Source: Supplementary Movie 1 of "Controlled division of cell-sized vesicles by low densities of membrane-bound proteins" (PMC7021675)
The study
The authors make giant unilamellar vesicles (GUVs), cell-sized synthetic lipid bilayer vesicles with no cells involved, and vary how much His-tagged GFP is bound to their outer surface, to test how bound protein affects membrane curvature and vesicle shape. The GFP binds to NTA anchor-lipids in the membrane.

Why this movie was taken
It follows one GUV while GFP in the exterior solution is lowered from 7.8 nM at 00:00 towards 1.2 nM. At the start the vesicle is a large sphere and a small sphere connected by a membrane neck. Left panel: GFP channel (green). Right panel: membrane channel (red; the membrane dye in the paper's methods is DiD). Fluorescence confocal imaging. The printed clock (min:sec) runs from 00:01 to 08:19 over 387 frames. Scale bar 5 µm; its drawn length differs between the first and last frames, so the magnification changes and apparent size must be judged against the bar. The anchor-lipid percentage is not stated for this movie.

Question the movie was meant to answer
Does the vesicle's shape change as the exterior GFP concentration is lowered, and if so, how and when?

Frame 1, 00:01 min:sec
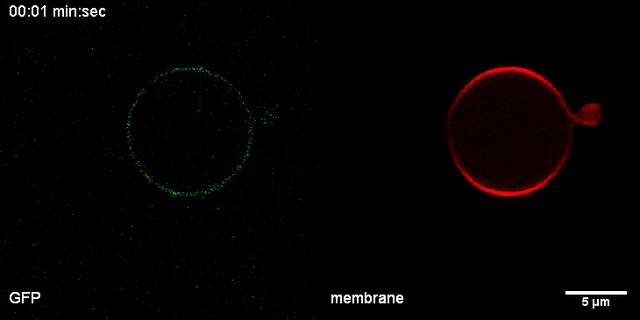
The system is a single lipid bilayer enclosing water, with no cytoskeleton or enzymes, so its shape is set by membrane area, enclosed volume and the bilayer's preferred (spontaneous) curvature. His-tagged GFP binds NTA lipids in the outer leaflet only. In related work, this one-sided coat makes the membrane prefer to bulge toward the protein, because bound molecules gain room on an outward-curved surface. A sufficiently large preference can hold an outward bud on a narrow neck without any constricting machinery. Lowering GFP in solution should let protein unbind and weaken that preference, testing whether the neck stays closed or opens and lets the bud merge back.

At 00:01 the vesicle is in its budded state: a mother sphere about 10 µm across carries a bud of roughly 2 µm, joined by a constricted neck too fine to tell whether it is open or closed. GFP outlines the mother and faintly marks the bud, while the lumen is nearly dark, as expected for sparse protein bound to the outside. The bud's filled look in the membrane channel probably reflects its small size and motion during scanning, and the brighter mother poles probably reflect dye orientation rather than lipid domains.

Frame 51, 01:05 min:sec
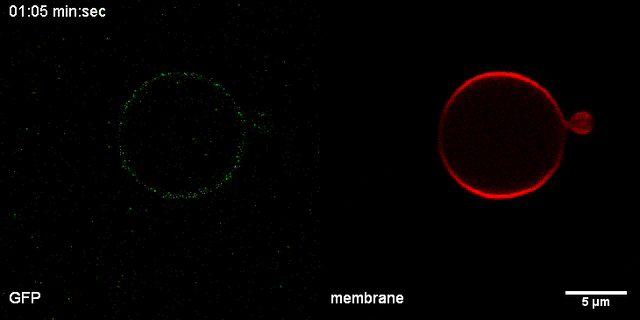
The vesicle holds its budded shape through the first minute. The roughly 2 µm bud stays on the mother, and the neck remains a fine constriction that neither widens visibly nor draws the bud inward. The bud shifts and changes outline slightly from frame to frame, without a lasting trend, as expected for a small thermally agitated body on a flexible tether.

The mother's contour also flattens and bulges gently, often near the neck, then rounds up again. These reversible undulations suggest a bilayer under low tension, with a little more area than a taut sphere would need.

The GFP coat is already fading: averaged around the rim, its signal above background has fallen by about a quarter by 01:05, while the membrane dye in the same rim is unchanged. Loss of focus cannot explain that. Early unbinding fits it, although GFP bleaching could contribute. Enough protein probably remains bound to keep the outward curvature preference above what this neck requires.

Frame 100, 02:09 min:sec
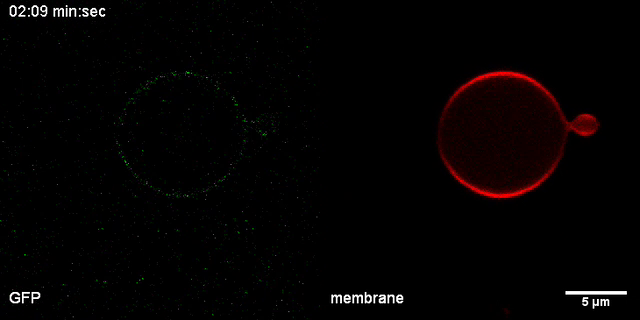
The vesicle still holds its bud on a narrow neck at 02:09, while its GFP coat keeps thinning. The rim signal is down to a little over half of its starting level, with the membrane dye steady, which strengthens the case for net unbinding as exterior GFP falls, although GFP bleaching could contribute. Some GFP still marks the bud.

The bud's membrane now often resolves as a rim around a dimmer interior, so it is a small hollow sphere, supporting the earlier view that its filled look came from size and motion. Beside the neck, the mother repeatedly draws into a shallow cone, and the bud tapers toward it, most clearly at 01:48 and 02:09. At 01:58 the bud is rounder and more compact, so this is fluctuation rather than steady opening. The neck itself is no wider than in the first minute and the bud no smaller, so the tapers are more likely undulations of a floppy membrane than a neck starting to let go. The membrane probably remains on the budded side of its stability limit.

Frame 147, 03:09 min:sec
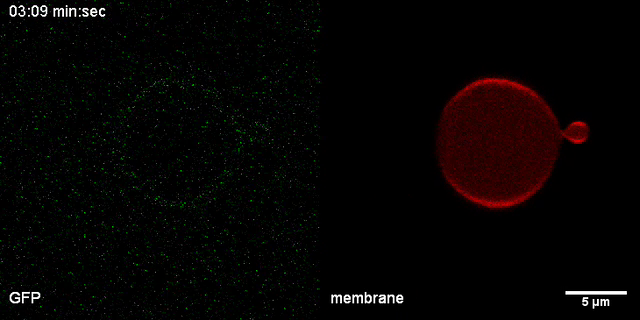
The vesicle remains budded through 03:09: the membrane still favours, or at least tolerates, an outward bud of about 2 µm on a narrow neck. The bud swings slightly around its attachment and the mother briefly flattens beside it at 02:19, but neither body gains area from the other.

The bud's taper toward the neck recurs throughout the interval, yet the neck stays as narrow as at any time so far. The taper is therefore probably the out-of-round shape of a floppy bud rather than a relaxing neck. The outward curvature preference apparently still exceeds what the neck needs.

That is notable because the coat has gone on thinning: by 03:08 the GFP rim above background is about 40% of its starting level. Losing more than half the signal has not yet changed the shape, as expected if the neck only responds below a threshold. At 03:09 GFP background rises everywhere, including in the lumen, while the mother's membrane rim fades against a filled-looking interior. A change in focus or detection probably explains this better than GFP rebinding or dye entering the lumen, so that frame cannot be used to judge coverage.

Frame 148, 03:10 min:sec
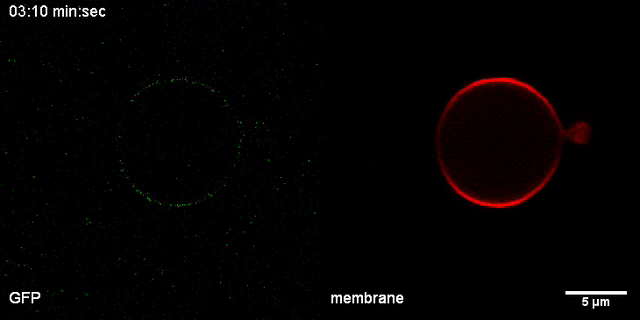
The vesicle is still budded and shows no real shape change in this second. The lumen is dark again and the mother's rim is sharp, so the filled interior at 03:09 was an imaging effect, as I suspected, and not dye entering the vesicle. The mother's section was slightly narrower and softer at 03:09 while the bud's rim was crisp. Now the mother is crisp and the bud is a dim, filled blur. The focal plane has therefore probably moved from the bud's midplane toward the mother's equator, perhaps along with a detection change that lowered the GFP background.

GFP still dots the mother's outline, with a few specks at the bud, so some protein remains on the outer leaflet and may still be sustaining outward curvature. The bud still tapers into its neck, which looks a little broader, but because the bud is out of focus, this is not evidence that the neck is opening.

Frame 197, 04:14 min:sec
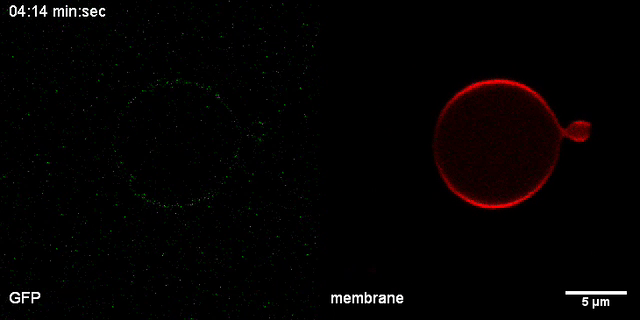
The membrane still keeps its bud outside on a narrow neck at 04:14, so a minute of further washing has not visibly tipped it into merging. In theory, a closed outward neck stays stable only while the spontaneous curvature is at least half the sum of the two spheres' curvatures, and opens below that [PMC10784401]. For radii near 5 and 0.9 µm this limit is roughly 0.6 to 0.7 per µm. The bud is sharp again by 03:21, supporting focus or motion as the cause of its blur at 03:10.

The bud's teardrop taper persists, and the mother draws into a shallow cone at the neck at 03:43 and more clearly at 04:14, but the bud is compact at 03:31 and 04:03. The neck's apparent width has hardly changed, so this is still fluctuation around a neck that is closed or nearly so. GFP still specks both bodies; the mother's rim above background is a little over a third of its starting level, which suggests continued unbinding, with bleaching not excluded. GFP outside the vesicle has meanwhile become slightly easier to see than the lumen, the opposite of dilution, so the displayed background cannot be read as exterior concentration.

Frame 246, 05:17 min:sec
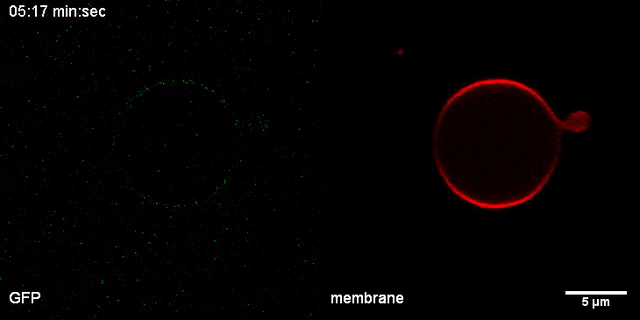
The vesicle keeps its outward bud for another minute, but the membrane around the neck may be starting to relax. Through 04:56 the bud stays about 2 µm wide, tapering into a fine neck as before. In the last twenty seconds or so the bud leans to one side and the mother's flank runs into it along a shallow, slightly concave slope, most clearly at 05:07 and 05:17, so the junction looks smoother and broader. A weakening outward curvature preference should do this, because a slightly open neck no longer needs such a sharp bend.

The change is small. The bud has narrowed by only a few per cent and the neck is at most a tenth of a micrometre wider than in earlier minutes, within its frame-to-frame scatter; similar cones have come and gone. The bud is also blurred and dim at 05:17, probably from defocus, which would itself thicken the neck.

GFP still specks both bodies. The mother's rim is patchy but still clearly above background, at a little under a third of its starting level. That fits continued unbinding, although bleaching remains possible.

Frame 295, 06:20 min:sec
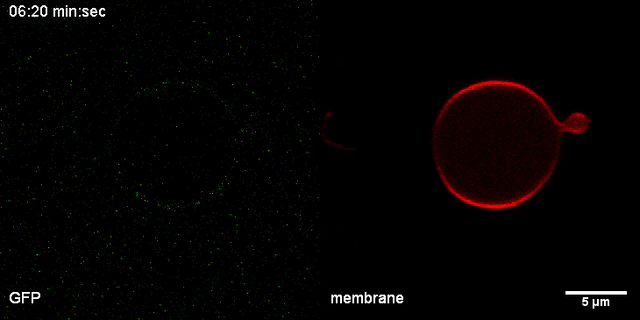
The neck is now widening, as expected if the membrane's outward curvature preference is weakening. At 05:27 the mother briefly rounds up and the bud pulls back to a compact body on a pinched neck, so the slope seen at 05:17 was still reversible. From 05:37 through 06:20, however, the mother's flank keeps running into the bud along a concave slope, and the bud stays teardrop-shaped. The bud's rim is sharp again at 06:20 and the taper remains, so defocus alone does not explain it.

From about 05:55 the apparent outer width of the neck stays above the range of the earlier minutes, reaching about 1 µm instead of 0.8 µm. The bud narrows to about 1.9 µm at the same time. A neck that widens while its bud shrinks is what a single bilayer should do as it lets membrane and water pass back toward the mother, although the mother's size does not yet show it and the neck's lumen is unresolved.

GFP on the mother is sparse but still traces her outline, at about a quarter of its starting level, and faintly marks the bud. Unbinding probably continues, with some bleaching possible.

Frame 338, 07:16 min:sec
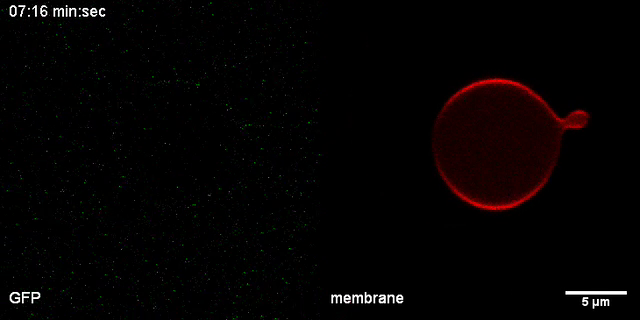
The vesicle's neck goes on opening slowly while the bud stays outside. Across this minute the mother's flank runs into the bud along a concave cone in every view, and the bud never snaps back to a compact sphere on a pinched neck as it did at 05:27. The neck's apparent outer width grows from about 1.05 to nearly 1.2 µm, the bud narrows to about 1.8 µm, and the whole protrusion lengthens slightly. Such a drift, beyond the frame-to-frame wobble, means the membrane is moving through a series of open-necked shapes rather than resting in one. The authors place the start of neck opening at 06:51, when exterior GFP reaches 1.2 nM; here the widening is already under way before that, and no jump marks that moment.

Opening therefore need not mean immediate collapse. At a given area and volume, the membrane can probably balance at a slightly widened neck, and widen it further only as its outward curvature preference falls. The mother gains no visible area.

GFP still traces faint arcs on the mother through 07:06, at about a sixth of the starting level; at 07:16 only a few specks follow the outline. That fits little protein remaining bound, though bleaching could exaggerate the loss.

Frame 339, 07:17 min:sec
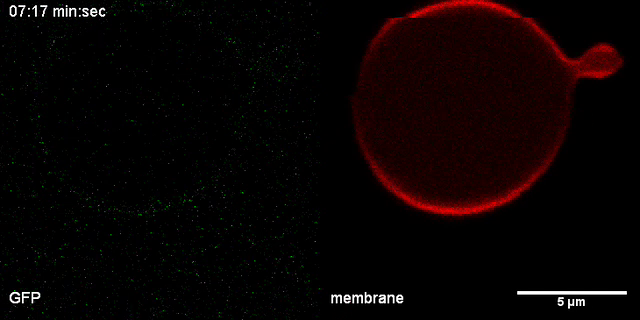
The vesicle keeps its open-looking budded shape, with no real shape change in this second. The apparent growth is a change of magnification: against the scale bar the mother is still about 10 µm across and the bud about 2 µm long. The step across the mother's top is a scan displacement, not a membrane defect.

The closer view strengthens the case for an open neck. The mother's membrane curves smoothly into the bud on one side and turns more sharply on the other, and the two walls begin to separate where they enter the bud, roughly half a micrometre apart. That is near the resolution limit, so the narrowest passage remains uncertain.

GFP again traces a sparse arc along the mother's lower flank, so some protein is still bound, and the few specks at 07:16 overstated the loss. Denser sampling at higher zoom probably explains this better than rebinding. The remaining coat may still favour outward curvature enough to hold the bud out.

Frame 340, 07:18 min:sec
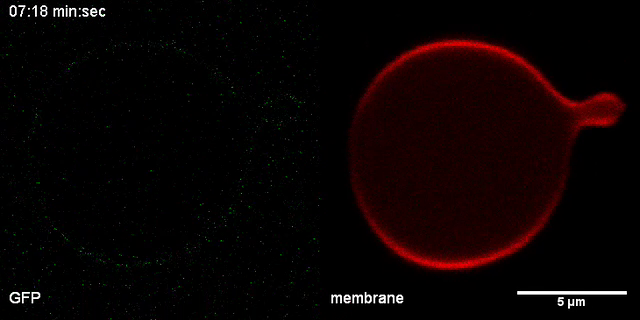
The membrane neck now looks open, joining the bud's interior to the mother's. At 07:17 the neck walls were just over 0.5 µm apart. At 07:18 they are roughly 0.8 µm apart, with a dim gap between them leading into the mother's lumen. This is the clearest evidence so far for the open neck that earlier notes could only infer. The bud's widest part is still about 1.5 µm, so the constriction is shallower and the bud looks more like a blunt finger. One second could catch a fluctuation, and the scan displacement at 07:17 may have distorted that neck, so the widening still needs to persist.

The membrane is probably losing the outward curvature preference needed to pinch the neck, while retaining enough area, and perhaps enough preference, to keep the protrusion. The mother remains about 10 µm across, without visible merging.

GFP sparsely outlines much of the mother and specks the bud, so the neck has opened with protein still bound: full unbinding was not needed.

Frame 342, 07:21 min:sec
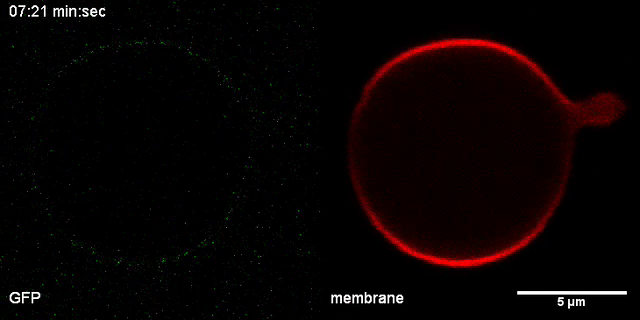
The vesicle keeps its open-necked bud, but the neck breathes from second to second. At 07:19 the bud rounds up to about 1.5 µm across and the neck walls draw back to roughly 0.6 µm apart, so the blunt finger and wider gap at 07:18 were partly a fluctuation. Even at this narrower moment no membrane visibly closes off the bud's mouth, which supports continuity between the two lumens. Such swings are expected if, near this shape, small changes in neck width cost the bilayer little bending energy.

By 07:21 the bud is a dim, filled blur while the mother's contour is crisp, so the bud has probably tilted or drifted out of focus, and its neck cannot be measured reliably. The mother remains about 10 µm across and shows no clear uptake of the bud.

GFP still traces sparse arcs on the mother. Its absence from the bud at 07:21 is probably due to defocus rather than selective unbinding, so some outward curvature preference may persist.

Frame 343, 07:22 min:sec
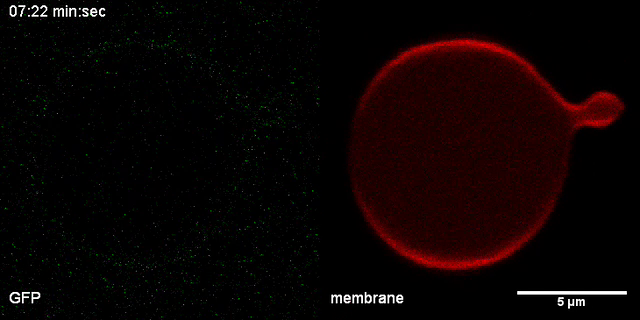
The vesicle keeps its bud on an apparently open neck, with no real shape change in this second. The bud's rim is sharp again and about 1.5 µm across, while the mother's contour has softened and its lumen looks slightly hazy. This is the reverse of 07:21, so the bud's blur there came from focus or tilt, and the haze is probably out-of-focus membrane light rather than dye entering the vesicle. The neck walls resolve at roughly 0.7 µm apart, close to 07:19, with no membrane visibly crossing between them. Returning to this width after 07:18 suggests that the neck fluctuates around a preferred opening, set by area, volume and the remaining curvature preference.

GFP specks cluster around the bud again, supporting defocus over selective unbinding. The mother's GFP rim is harder to see against a grainier background, so this frame cannot show further loss. The lumen still has fewer specks than the surroundings, consistent with an intact bilayer keeping GFP outside.

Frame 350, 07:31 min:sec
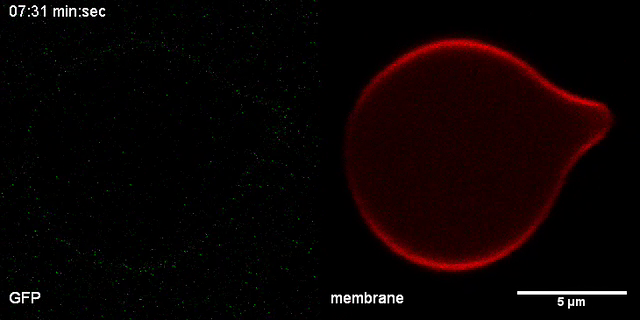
The vesicle now loses its neck: after minutes of slow widening, the bud's membrane opens into the mother within a few seconds. Through 07:26 the bud keeps its rounded head while the neck walls fluctuate around 0.6 µm apart. At 07:27 they are about 0.7 µm apart, by 07:28 more than 1 µm, so the waist has almost gone and the bud is a finger. At 07:30 that finger is broader, yet its tip is still as far from the mother's centre as before. Only at 07:31 has the tip pulled in, by about 0.5 µm, leaving a smooth cone with no constriction. Neck opening thus comes first and retraction follows, which is the order expected if the neck's constriction was holding the bud out. The contour stays crisp and continuous, so this is a change of shape, not defocus or rupture.

GFP still sparsely marks the outline and the cone, with no matching sudden loss. Gradual unbinding has therefore probably taken the outward curvature preference below what this neck needed, after which bending energy drove rapid relaxation while fluid moved freely through the wide opening. Excess area remains in the cone, so merging is incomplete and could still reverse.

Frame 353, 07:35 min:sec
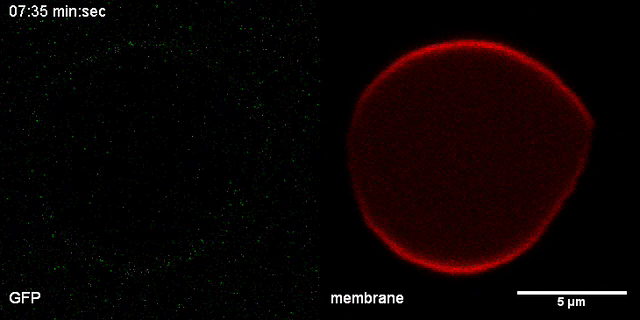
The vesicle has now almost completely taken its bud back, so the cone at 07:31 was a stage of merging rather than a reversible swing. Its concave flanks have straightened into a blunt cone by 07:32. By 07:34 only a rounded corner remains, which is slightly flatter at 07:35. Along the bud axis the vesicle shortens from about 12.2 to 11.6 µm in the first second, then only to about 11.3 µm. This fits bending energy driving the retraction quickly while the membrane is strongly curved, then more weakly as it nears a sphere, with lipid and water moving freely into the mother.

As the bud goes in, the main body's section widens: a circle fitted to its membrane grows from about 9.9 µm at 07:30 to nearly 10.3 µm at 07:35. A sphere that much larger would need about 8% more membrane, and the bud held only about 3% of the area and under 1% of the volume. The body has therefore probably flattened slightly out of the imaged plane, using the released area, or the plane has shifted nearer its equator.

GFP still sparsely traces arcs on the mother, and the lumen stays darker than outside, so the bilayer remained intact and merged with some coat still bound.

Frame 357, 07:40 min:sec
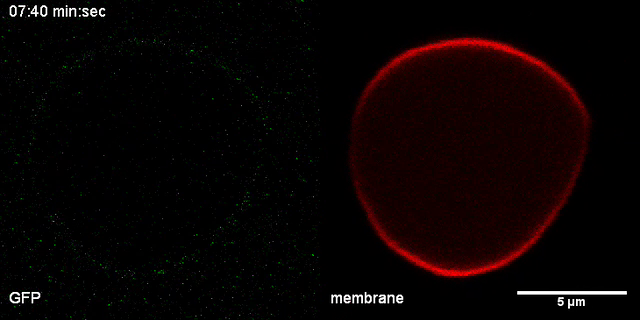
The vesicle is now rounding up as one body, in a slower final stage of merging than the collapse a few seconds earlier. Along the old bud axis it shortens only from about 11.2 to 10.9 µm, while the perpendicular width grows slightly, from about 10.6 to 10.8 µm. The flank below the former bud is uneven at 07:35, nearly straight at 07:36 and gently convex by 07:39. Bending energy probably drives this, but weakly now that only broad curves remain. For a fluid bilayer this size, water viscosity alone would make such relaxation take seconds.

A blunt corner persists where the bud was, and the opposite side and lower end are also not quite round. The bud's spare area therefore seems to be spreading into low, whole-vesicle deformations rather than disappearing, although some of these could be passing undulations.

GFP still dots much of the contour, including around the corner at 07:37 and 07:40, so some coat remains without holding a bud.

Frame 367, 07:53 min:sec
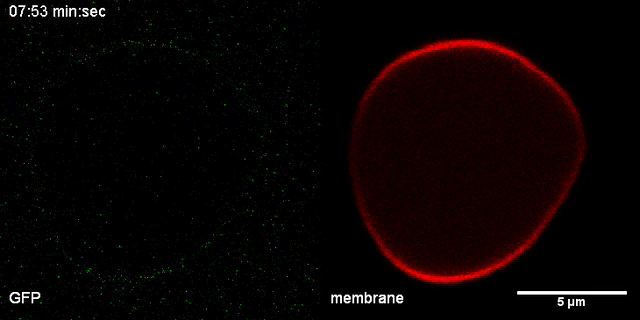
The vesicle has finished absorbing its bud and is now one floppy, fluctuating body. The blunt corner at the former bud site outlasts the first few seconds, beside a straight flank at 07:43, and then softens to a broader curve by about 07:48. No neck or protrusion re-forms there by 07:53.

The membrane does not settle into a sphere, however. Shallow shoulders appear away from the old bud at 07:50, and by 07:53 the flank next to that site flattens or dips slightly as the opposite lower end bulges. Measured along the membrane line, the section goes from about 10.6 by 10.1 µm at 07:40 to 10.8 by 9.9 µm at 07:53, with no change in its area, and its long axis has swung away from the old bud axis. These are shape swings without visible swelling. My earlier picture of steady rounding was too simple: the bud's spare area probably now feeds thermal undulations of a low-tension bilayer, though residual flow could add to them.

GFP still sparsely traces opposite arcs, so some coat remains, probably too weak in its curvature preference to stabilise a bud at this area and volume.

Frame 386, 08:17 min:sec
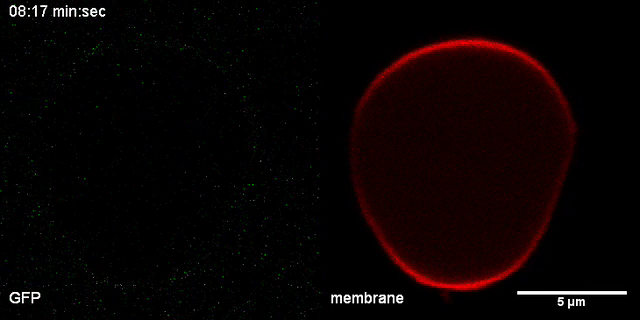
The vesicle stays merged, and its floppy membrane now swings into a longer, egg-like shape. Through 08:06 the section wavers between about 10.7 and 10.8 µm long and 9.9 to 10.0 µm wide, measured along the membrane line. It then lengthens towards its lower pole and narrows across the flanks, reaching about 11.1 by 9.7 µm by 08:17, as that pole becomes more pointed. Lengthening matched by narrowing at constant section area fits redistribution of membrane at nearly constant volume, though rotation could contribute. So mild an elongation needs less than 1% excess area, well within the roughly 3% supplied by the bud. Slow, whole-vesicle deformations like this are probably thermal, but residual flow remains possible.

A blunt corner shows again on the side flank where the bud used to join, about twice as curved as the rest of the outline, without growing a neck. A local leftover of composition or of bound protein is possible, but the movie cannot test it. The faint membrane speck just outside the lower pole at 08:17 is too brief to call a new bud.

GFP still faintly rings the membrane through 08:14 but is barely distinguishable at 08:17. One grainy frame cannot establish further unbinding; whatever coat remains does not rebuild the bud.

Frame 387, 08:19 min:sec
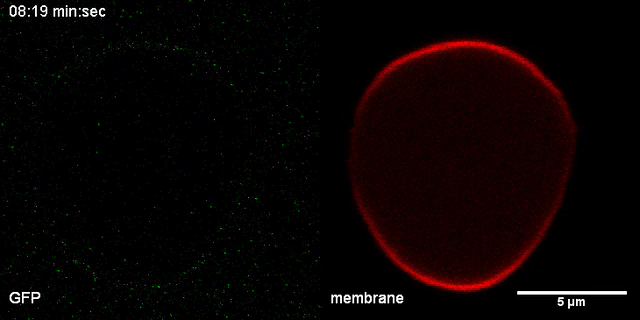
The vesicle ends the movie as a single, floppy body, still about 11 by 9.8 µm along its membrane. Over these two seconds its egg shape persists, but the shoulder beside the upper pole flattens from convex to nearly straight, making that pole slightly more peaked. So local a change at nearly constant size fits a passing undulation of a bilayer with spare area, although residual flow is still possible. The speck outside the lower pole is gone, so it was not a new bud.

GFP again traces faint arcs along the upper pole and lower flank, so its near absence at 08:17 was at least partly noise. Some coat remains, and the darker lumen fits an intact bilayer.

Overall, the bud held its shape for about five minutes while the GFP rim dimmed, its neck then widened gradually for about two and a half minutes, and it merged within seconds and did not return. That is what a neck losing stability below a threshold curvature preference would do, although this one vesicle cannot give that threshold or exclude other influences.

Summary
The system is a fluid bilayer with no cytoskeleton or enzymes. Its shape depends on area, enclosed volume and spontaneous curvature. GFP bound only to the outer leaflet is thought to make it prefer outward curvature, which can hold a bud on a narrow neck.

At 00:01 a sphere about 10 µm across carried a bud of about 2 µm. The GFP rim faded steadily, to under half its starting signal by about 03:00, while bud and neck stayed the same. From about 05:00, clearly by 06:00, the neck widened gradually (apparent outer width 0.8 to nearly 1.2 µm) and the bud narrowed to about 1.8 µm. At 07:17 to 07:27 the neck walls were resolved about 0.5 to 0.8 µm apart, fluctuating. The neck disappeared between 07:27 and 07:31, before the bud's tip pulled in, and by 07:35 only a blunt corner remained. The vesicle stayed one floppy body, egg-shaped at 08:19, with a blunt corner still traceable at the old bud site. Spontaneous curvature probably fell until the neck opened and bending energy pulled the bud in.

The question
Yes, the shape changes: the neck opens slowly, then the bud merges quickly. Frames at 00:01 and 04:14 show the budded state, 06:20 and 07:16 the widening neck, 07:17 and 07:18 an apparently open neck, 07:27 to 07:35 the merging, and 08:19 a single body. No bud returns. The authors put the start of opening at 06:51, at 1.2 nM; in these frames the neck was already widening by then. Theory predicts a closed neck opens when spontaneous curvature falls below half the summed sphere curvatures [PMC10784401].

The movie answers how and when clearly, but the cause only partly. The GFP rim fell to about a sixth of its start by 07:10 while the membrane dye barely changed, which fits unbinding, yet GFP bleaching is not excluded. Exterior concentration cannot be read from the display: GFP outside, compared with the lumen, rises rather than falls. There is no control vesicle without dilution. In the paper's washout movie, dissolved GFP in a dead-end channel halves in about 2.4 minutes, and that channel is said to screen flow, but this does not show the conditions at this vesicle. Osmotic change or light could still contribute, and one vesicle gives no precise threshold.

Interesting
1. The neck collapsed about ten seconds after the magnification rose at 07:17. Denser scanning may have delivered more light, altering lipids or tension. The zoom cannot have started the opening, because the neck had been widening for over two minutes and its average width did not jump at 07:17; whether it hastened the collapse is uncertain. Test: zoom in without dilution, and dilute at constant low exposure.

2. The main body's section widened during merging, from about 9.9 to 10.3 µm at one magnification, more than the bud's area and volume could give a sphere. The vesicle may have flattened out of plane, using the released area, or the focal plane may have shifted; swelling is less likely because the widening came within seconds, together with the retraction. I am confident in the widening, not its cause. Test: z-stacks and matched osmolarity.

3. Some GFP remained after merging, so partial unbinding may suffice. The shape tolerated loss of more than half the rim signal before the neck moved, as a threshold would predict. I am fairly confident that some stayed, but not how much. Test: calibrate rim intensity with bleaching controls, then raise GFP again to see whether the bud re-forms or shows hysteresis.

